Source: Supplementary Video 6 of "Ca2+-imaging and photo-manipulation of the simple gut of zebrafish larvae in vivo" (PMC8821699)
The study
The authors use calcium imaging and light stimulation in living zebrafish larvae to examine how gut muscles, enteric neurons and other gut cells take part in gut movements.

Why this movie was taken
It is one of the light-stimulation experiments. The larva is Tg(hsp70: Gal4); Tg(UAS: ChR2-eYFP), heat-shocked at 6 days post-fertilization (dpf) so that scattered cells express ChR2-eYFP, a cation channel opened by blue light, and filmed at 8 dpf. Two enteric neurons expressing it lie near the anus, and a small spot of blue light is applied to them. The larva is anaesthetized with Tricaine, treated with PTU against pigment and embedded in 1% agarose. The view is a single greyscale live image of the gut near the anus, through a 40x water lens; no fluorescent marker is shown in colour. Each frame was a 1 s exposure; playback is stated as 5 times faster than real time. No clock, scale bar or light-on label is visible in the first and last frames, so when the light is on is not known from them.

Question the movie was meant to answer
Does movement of the gut near the anus change when these two neurons are illuminated with blue light, and if so how, when and where?

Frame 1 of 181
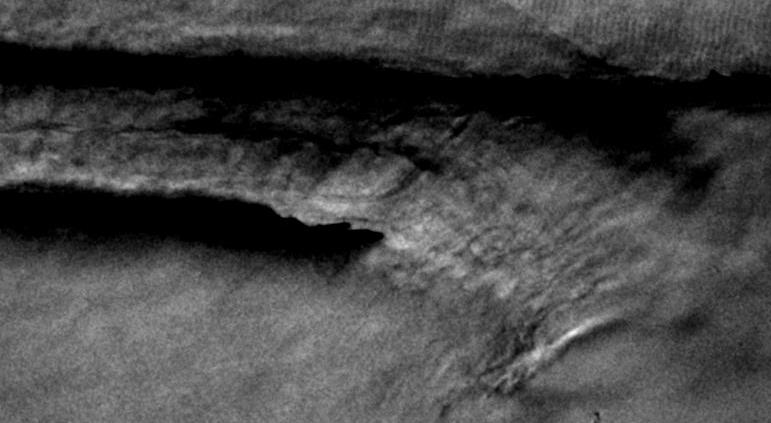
The hindmost gut of an 8 dpf larva runs beneath the trunk muscle, whose fine cross-striations mark it as skeletal, then turns ventrally toward the anus, probably at the creased tissue beside the bright edge of the body wall. The gut wall is simple: an epithelium wrapped by thin circular and longitudinal smooth muscle, with single enteric neurons scattered along it. In zebrafish larvae generally, circular contraction narrows the tube, longitudinal contraction shortens it, and excitatory and inhibitory neurons shape both, while muscle and pacemaker-like cells can also generate rhythm of their own.

The experiment asks whether two neurons are enough to alter this movement. Blue light opens ChR2, cations enter, and the neurons depolarize and may release transmitter. Their transmitter type is not given, so contraction, relaxation or no change are all possible. Tricaine, which blocks voltage-gated sodium channels, could weaken spiking and spread along axons.

Here the distal gut shows no widely opened lumen; a thin dark line within the tube is probably its collapsed lumen, and the wall near the anus looks finely folded. One still frame cannot separate resting tone from a contraction in progress. The ChR2 neurons cannot be identified, so this frame serves as the starting posture, not as a proven light-off baseline.

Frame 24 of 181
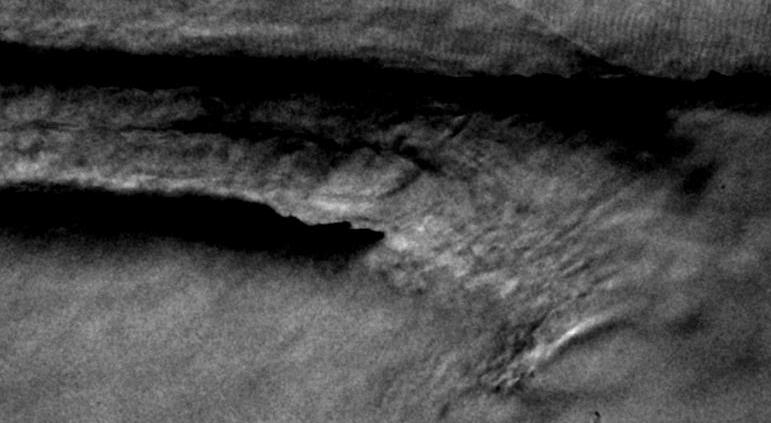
The distal gut is not at rest: its wall makes small, repeated local movements while the tube keeps its overall posture. At the bend, folds appear just on the anal side of the rounded end of the upstream gut at about 4-5 s and are gone a second later, with a fainter repeat near 18 s. The wall between bend and anus stirs weakly at 9-13 s and most strongly at 19-23 s, when its fine folds and dorsal margin shift together and the anal end of the collapsed lumen shifts slightly with them. The bend quietens again by the end.

Local smooth muscle shortening and recoil is the likeliest cause, because the striated trunk muscle does not join in, which argues against a body twitch. The muscle is probably firing on its own or under weak enteric drive. There is no ring of narrowing travelling toward the anus and no opening of the lumen, so this looks more like local tone shifting in place than propulsion.

The image brightness stays steady, with nothing to suggest that blue light has come on, so this probably shows the spontaneous activity of the segment. At 1 s per frame, faster twitches could be missed.

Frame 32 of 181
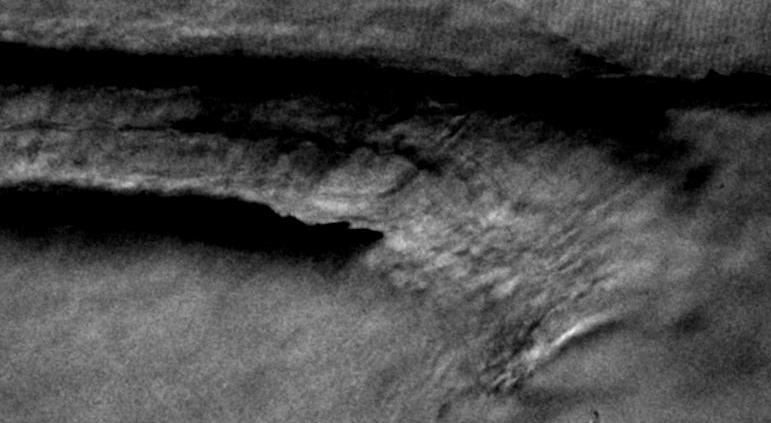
The two ChR2-eYFP neurons probably reveal themselves at the end of this stretch, as the blue light comes on. Within a single frame, two separate patches in the segment near the anus brighten: a compact one just on the anal side of the bend, and a broader, blurred one farther along, on the tail side of the segment. An abrupt local brightening at two places fits eYFP in two cells being excited by the same light that opens ChR2; a contraction would move folds, not add light at fixed spots.

Before that, the gut is still spontaneously active. Curved folds form at the bend for about a second near 27 s and vanish, the wall between bend and anus shifts again at that moment, and it moves strongly over the last second before the light. The trunk muscle stays still, so local smooth muscle is the likely cause. No narrowing travels along the tube and the lumen does not open.

The light thus arrives on a segment already in motion. Cation entry through ChR2 should now depolarize the two neurons; whether they excite or inhibit the muscle depends on their transmitter, and one frame is too short to show it.

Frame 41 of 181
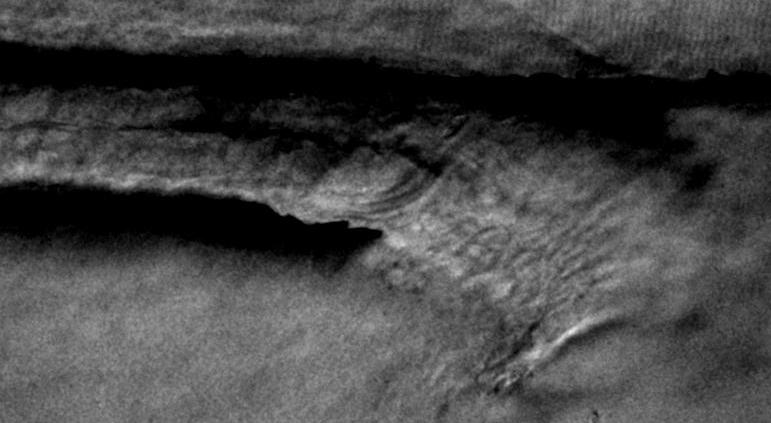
The wall between bend and anus falls still within about 3 s of the light coming on, while the bend goes on moving. In this lit segment the fine folds still shift over the first 2-3 s, then hold nearly the same pattern from about 35 s. Both bright patches stay lit throughout, so the ChR2 neurons are probably still being driven.

The bend does the opposite. After about 6 s of quiet, curved folds appear just on the anal side of the rounded end of the upstream gut, disappear a second later, and return at the end as several deep nested arcs. These are two brief twitches rather than one growing movement, and they repeat the kind of folding seen there before the light. Smooth muscle is probably shortening and buckling the softer inner wall. No narrowing passes toward the anus.

A stop in the lit segment with continued twitching just upstream fits local inhibition: the two neurons may release an inhibitory transmitter onto nearby muscle or pacemaker-like cells. Nitric oxide and VIP, which relax gut muscle in other vertebrates, are present in the adult zebrafish gut (PMC7859111), but the transmitter here is unknown, and a chance pause is not yet excluded.

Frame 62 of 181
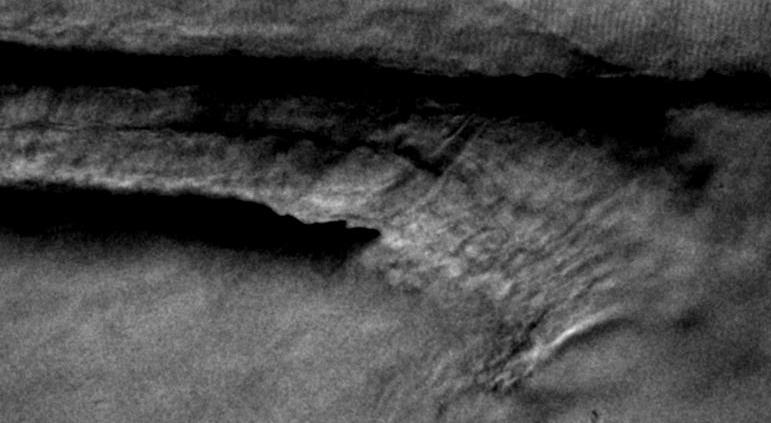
The wall between bend and anus stays arrested for the rest of the illumination, about 30 s in all, while the bend upstream keeps twitching. In the lit segment the folds hold their places, and their residual movement is no larger than image noise. The two patches remain bright, dimming slowly as eYFP would if it bleached, and in the last frame they go dark together: the light has just been switched off.

At the bend, folds return at 43-44 s as the tail of the earlier twitches, then fade, and the wall is mostly quiet for about 10 s. Strong curved folds appear for one frame near 57 s and are gone at 58 s. Straight parallel folds then sharpen over the last 2-4 s and reach from the dorsal wall across the tube. Folds across the gut's axis would fit longitudinal muscle crowding the wall, although circular bundles could look similar.

The muscle at the bend therefore remains excitable while that on its anal side is silent, which argues against general fatigue or anaesthetic depression. Local inhibition by the two neurons is a good explanation. Reduced excitatory input could also do it, and recovery without light is still to be seen.

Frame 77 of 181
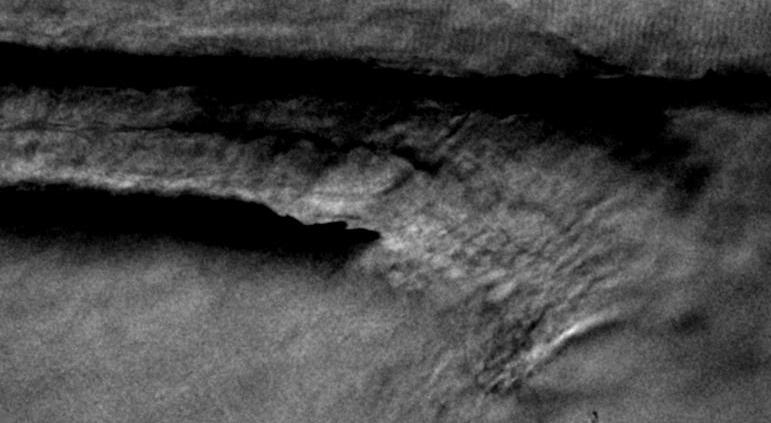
The wall between bend and anus stays still for about 11 s after the light goes off, then starts to move again. From about 73 s its slanted folds shift from one second to the next, and at the end they move more strongly, so spontaneous activity in this segment is coming back. The two bright patches stay dark, which fits neurons no longer being lit.

A pause that outlasts the light cannot be an optical effect of the illumination. It suggests slow recovery: the inhibitory signal, or its effect on muscle calcium, may take seconds to wear off, or pacemaker-like cells may need time to restart. An unrelated long pause remains possible, but this one lasted about 40 s from soon after light-on, far longer than any before.

The bend relaxes quickly from the movement in progress when the light ended. Its straight folds are gone from across the tube within a second or so, and only short, faint ones reappear, including one near 73 s as the lower wall resumes. No narrowing travels toward the anus, and the trunk muscle stays still.

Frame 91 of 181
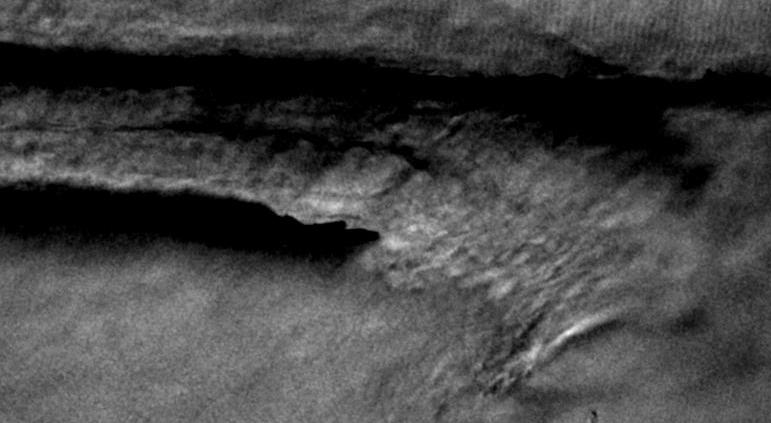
The wall between bend and anus is active again, in the dark. Its folds shift and rearrange in short bouts near 77-79 s and 82-84 s, calm down for about 6 s, then change strongly at 91 s, when they become finer, more streaked and better aligned while the anal end of the collapsed lumen draws back slightly upstream. The movements are small and reverse within a second or two, as expected of local smooth muscle shortening and recoil. A small focus change could add to the streaking.

This return of irregular movement after the long lit silence supports reversible inhibition: the muscle and its pacemaking were not damaged or exhausted, only held quiet. The activity resembles that seen before the first light pulse.

The bend takes a smaller part. Faint curved folds come and go there around 80-82 s and again near 89 s, and at 91 s the bend and the distal wall move together. The trunk muscle stays still, no ring of narrowing travels to the anal crease, and the lumen does not open, so the segment is stirring in place rather than propelling.

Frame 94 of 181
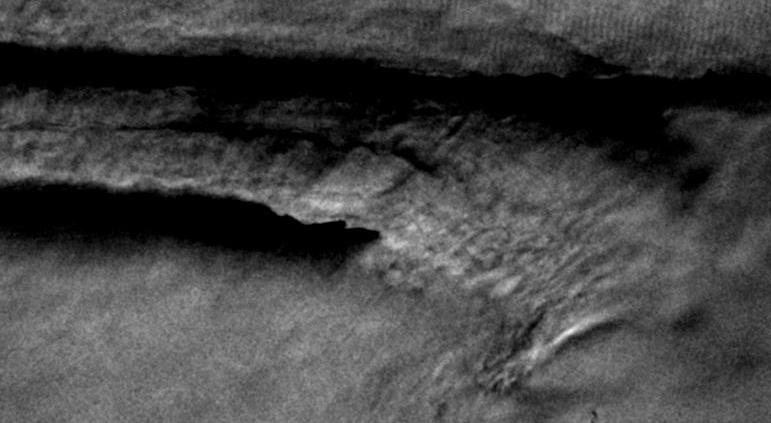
The gut wall at the bend joins the movement of the distal wall and then quickly eases. Over about 2 s, straight parallel folds form from the dorsal wall down across the anal end of the collapsed lumen; a second later they are already shorter and fainter. Between bend and anus, the folds stay streaked, shift and partly lose their alignment, and they are still moving at the end. The anal crease and trunk muscle do not join in, so local smooth muscle is probably shortening and crowding the wall for a second or two, then letting it recoil.

The distal wall began to move about 2 s before the clear folds at the bend, so activity may start on the anal side here, but at one frame per second this order is not firm. No narrowing travels to the anal crease.

The light is off, so this combined movement is spontaneous, from muscle, pacemaker-like cells or ongoing enteric drive. It also shows that bend and distal wall can be active together, which makes their separation during the light, with the bend twitching and the distal wall silent, more telling.

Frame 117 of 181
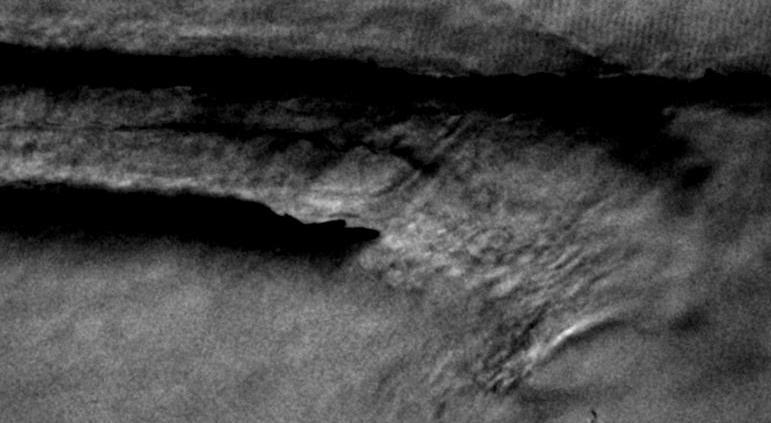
The wall between bend and anus is at its most active so far, still without light. After a calm of about 5 s near 97-101 s, its folds and margins shift strongly at 103-105 s, the largest movement there so far, and then again every few seconds, near 107, 109, 111, 113 and 117 s. The shifts are small and reverse quickly, so the smooth muscle is probably shortening in place at irregular intervals. No ring of narrowing moves along the tube.

The bend moves too. Weak folds appear at about 103-104 s with the large distal movement; straight folds form clearly at 110 s, reaching from the dorsal wall across the anal end of the collapsed lumen for one frame; and a weaker set forms at the end. Bend and distal wall do not always move together: the clear fold at 110 s falls between two distal movements.

Irregular firing at several points fits intrinsic excitability or pacemaker-like cells, shaped by enteric input. The trunk muscle stays still, so body movement is not the cause. With the two neurons unlit for almost a minute, this vigorous activity is the natural comparison for their effect: the segment is clearly able to move when they are not driven.

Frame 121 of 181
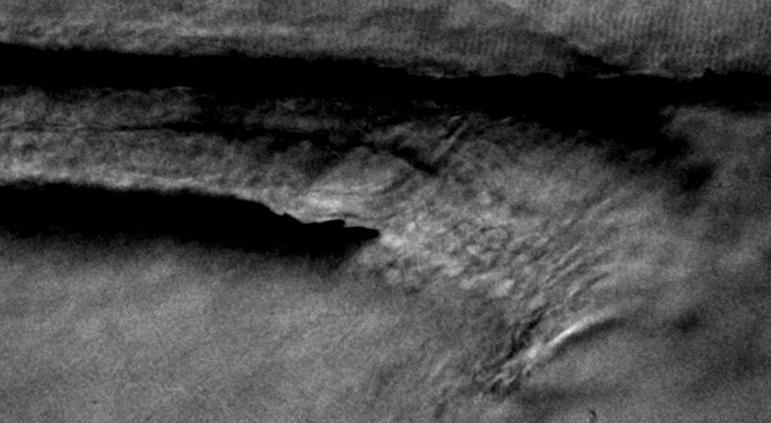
The two ChR2-eYFP neurons light up again in the last frame, as a second period of blue light begins. The same two patches brighten at once, one just on the anal side of the bend and one farther along on the tail side, at the same places as before, which supports reading them as two fixed fluorescent cells.

The light meets a segment that was moving. Between bend and anus, the slanted folds shift noticeably over the first 2 s and then settle a little; a few look longer and clearer toward the dorsal side. At the bend, the weak parallel folds lose their reach across the anal end of the collapsed lumen within a second or two, leaving short remnants, so that movement was spontaneous and faded before the light.

The crease and trunk muscle do not join in, and no narrowing travels. One lit frame cannot show a response, but the setting now repeats the first trial: an active distal wall, then light on the same two neurons. If they inhibit the muscle, this wall should fall still again while the bend may keep twitching.

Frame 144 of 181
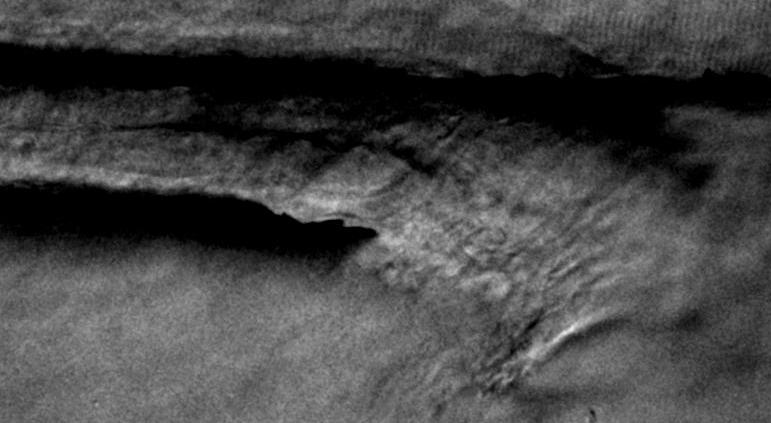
The wall between bend and anus falls still again, within about a second of the second light-on, and stays still for this whole stretch. Its folds keep nearly the same pattern, with no movement beyond image noise, although it had been shifting every few seconds in the dark. The two patches remain lit. The same stop after both light-ons makes a chance pause unlikely and supports a causal effect of driving the two neurons.

The bend, just upstream, goes on twitching. Folds deepen near 123 s and 125 s on the anal side of the rounded end of the upstream gut, again clearly at 135 s as curved folds, and more faintly around 137-143 s, each mostly fading within a second or two. So the arrest is local: it spares muscle only a short way toward the mouth.

That pattern fits an inhibitory output directed locally or toward the anus. In mouse colon, nitric oxide from inhibitory neurons suppresses calcium release in pacemaker cells and so quiets the muscle (PMC6416298); something similar may occur here, but neither transmitter nor target cell is shown. No narrowing travels toward the crease, and the trunk muscle stays still.

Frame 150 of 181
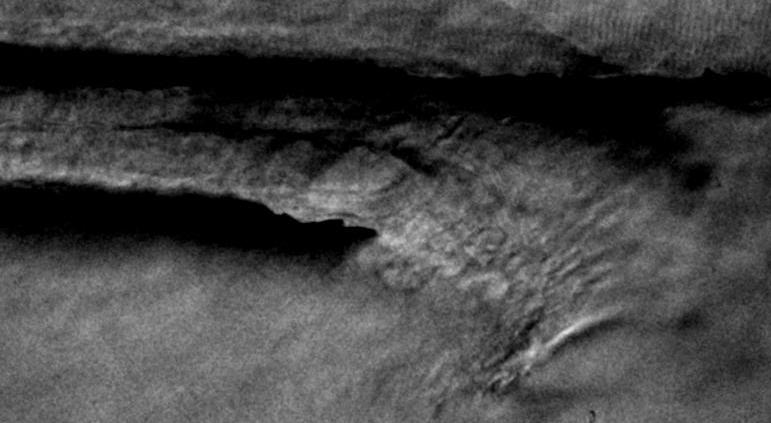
The wall between bend and anus remains arrested until the light ends. The slanted folds hold their pattern, with residual change no larger than noise, and in the last frame the two bright patches go dark together, closing a second illumination of about 29 s. The loss of the glow makes the segment look slightly different in that frame, but the folds themselves have not moved.

The bend twitches once more under the light. About 2 s in, straight parallel folds reach from the dorsal wall across the anal end of the collapsed lumen, shrink within about a second, and return more weakly at 148 s. Local smooth muscle is probably shortening briefly and recoiling, as it did before and during earlier light.

The contrast is now clear in both light periods: the bend keeps its brief movements while the wall on its anal side is silent. The arrest is therefore not a general loss of muscle excitability. Direct inhibition of muscle by the two neurons, inhibition through pacemaker-like cells, or withdrawal of excitatory input could each produce it. Trunk muscle stays still, and no narrowing or lumen opening follows.

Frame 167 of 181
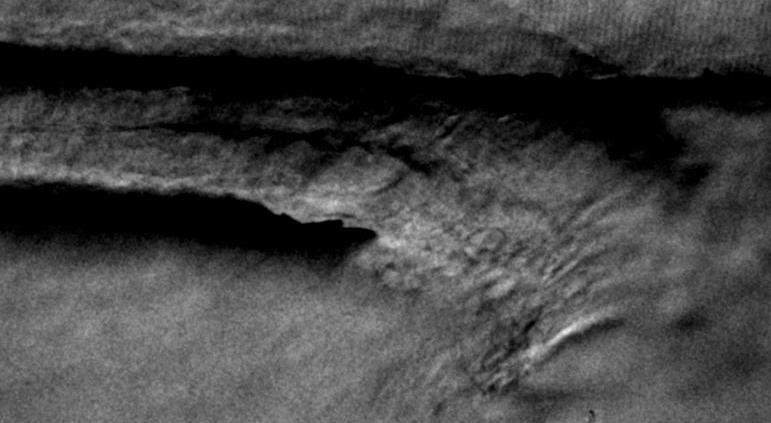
The wall between bend and anus stays still for about 15 s after the second light-off, then starts to move again. Its folds keep their places until about 165 s; in the last 2 s they become longer, smoother and more curved, mainly toward the dorsal and anal side, as the wall shifts. The delay resembles the one after the first light period, somewhat longer, so the quiet again outlasts the light. That fits inhibition that wears off over seconds, or a pacemaking process that needs time to restart.

The bend twitches on during this pause. About 3 s in, a dark fold reaches from the dorsal wall to the anal end of the collapsed lumen and is mostly gone a second later; fainter curved folds come and go around 157-163 s. Upstream muscle thus stays excitable while the distal wall is still silent.

The trunk muscle does not move with the distal wall at the end, so local smooth muscle is probably pulling on it again, though a focus shift could add to the change. No narrowing travels yet. A silence with light and a return without it has now happened twice, which makes a reversible effect of the two neurons the best-supported explanation.

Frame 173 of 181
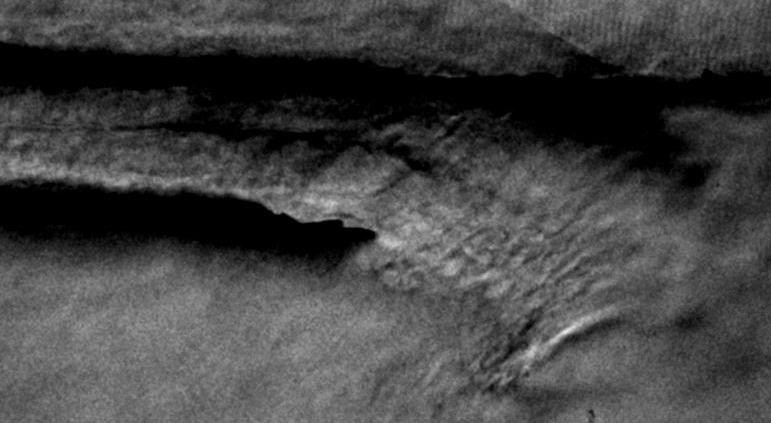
The wall between bend and anus is moving vigorously again, and the bend twitches with it. The distal folds shift strongly at the start, calm down for about 2 s, and shift again at the end, when they give way to finer, more numerous streaks. This is activity of the size seen in the dark before the second light period, so recovery from the arrest looks complete.

At the bend, straight folds reach within 1 s from the dorsal wall across the anal end of the collapsed lumen, with curved ones around the rounded end of the upstream gut. They weaken by 2 s and are short remnants by 3 s. The fast rise and recoil resemble the earlier twitches there, with and without light.

The distal wall began to move about 2 s before these folds, as it did once before, and its second movement at the end has no clear fold at the bend, so the two sites can act separately. No narrowing travels toward the anal crease, and the trunk muscle stays still. With the neurons unlit, the drive is probably intrinsic muscle or pacemaker-like activity, or ongoing enteric input.

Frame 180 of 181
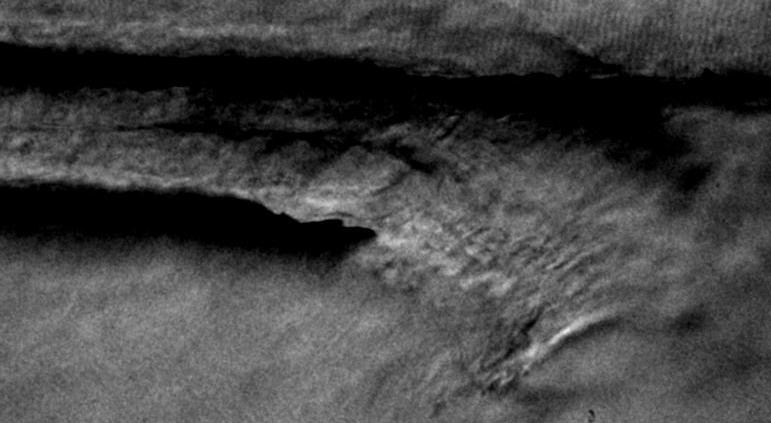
The wall between bend and anus keeps moving gently in the dark. Its slanted folds sharpen, soften and shift from second to second, less than in the preceding bouts but still more than during either lit arrest. The changes reverse quickly and have no steady direction, as expected if small groups of muscle cells shorten and recoil in place. A slight focus change could add to them.

The bend is nearly at rest, with short fold remnants at the dorsal wall and only faint, brief folds near 175 and 178 s. Movement of the distal wall without a matching fold at the bend shows again that the two sites need not act together. No narrowing passes on toward the anus.

Across the movie, both light periods were followed by the same sequence: the distal wall stopped within seconds, stayed still throughout, remained still for some 11-15 s after the light, and then resumed, while the bend twitched on. That supports a local, reversible inhibitory effect of the two neurons. Whether they act on muscle, on pacemaker-like cells or on other neurons is not shown.

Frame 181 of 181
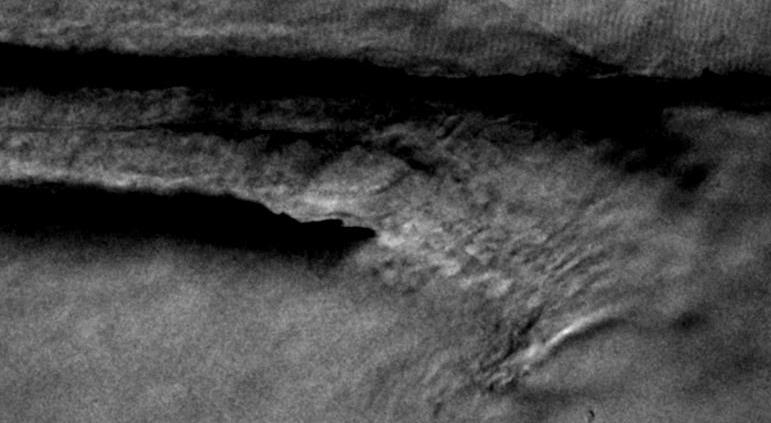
The gut wall between bend and anus is still gently active in this last second: its fine, broken folds shift and blend into somewhat longer streaks toward the dorsal and anal side. Weak smooth muscle pull could align the inner wall this way, though a small focus shift could add to it. The change is larger than anything in the lit arrests but well below the strongest movements in the dark.

The bend remains essentially at rest. The fold remnants at the dorsal wall do not reach across the anal end of the collapsed lumen as they did in the twitches. The anal crease and striated trunk muscle stay still, and the tube neither narrows nor opens.

The movie therefore ends some 30 s after the second light period with spontaneous movement restored, which confirms that the arrest was reversible. A further illumination would be needed to see whether the stop can be repeated a third time.

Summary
The larval hindgut moves when its smooth muscle shortens, driven by intrinsic or pacemaker-like activity and adjusted by excitatory and inhibitory enteric neurons. Here the wall near the anus makes small, irregular local movements from the start. At 1 s per frame, two patches, probably the two ChR2-eYFP neurons, light up at 32-61 s and again at 121-149 s, marking the blue light. Each time the wall between bend and anus fell still, within about 3 s at the first light-on and about 1 s at the second. It stayed still throughout the light and for roughly 11 and 15 s afterwards, then moved again, from about 73 s and 166 s. Average displacement of this wall fell from about 0.4 of a pixel in the dark to about 0.1 in the light.

The bend just upstream behaved differently. Brief folds beside the anal end of the collapsed lumen appeared and faded, mostly within 1-3 s, both without light (about 5, 27, 93, 110, 153 and 168 s) and during it (39-44, 57, 61, 125, 135 and 146 s). No ring of narrowing travelled to the anus, no lumen opened, and the trunk muscle made no twitch.

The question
Yes: movement near the anus stops while the two neurons are lit. Frames 19-23 show the distal wall moving before light, frames 35-61 show it still, and frames 73-120 show it moving again; frames 122-149 and 166-181 repeat the stop and the recovery. The two quiet spells lasted about 40 and 45 s, whereas calm stretches outside them lasted 7 s at most. The effect is local, because the bend on the oral side kept twitching. A change in brightness cannot explain it, since the stillness outlasted the light. Two trials in one larva make inhibition by the neurons likely but do not prove it: this movie has no ChR2-negative comparison of the same segment, and neither transmitter nor target is shown.

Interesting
1. The stillness outlasts the light by 11-15 s, although channelrhodopsin itself closes far faster than this. Slow inhibitory signalling, such as nitric oxide acting on muscle or pacemaker cells as it does in mouse colon (PMC6416298), or slow restarting of a pacemaker, could explain it. I am fairly sure of the delay, not of its cause. Calcium imaging of muscle during and after light, with and without a nitric oxide synthase blocker, would test this.

2. The bend keeps twitching under light, about as often as without it, while its anal neighbour is silent. This could mean that inhibition is aimed anally, as in the descending arm of a peristaltic reflex, or simply that it reaches only nearby muscle. My confidence in the contrast is high, in the direction low. Lighting each neuron alone and tracing its axon would separate these.

3. The second arrest was faster than the first, about 1 s against 3 s. It may reflect a primed inhibitory pathway, or only where the light fell within a bout of movement. My confidence is low; many more light pulses at random moments would tell.

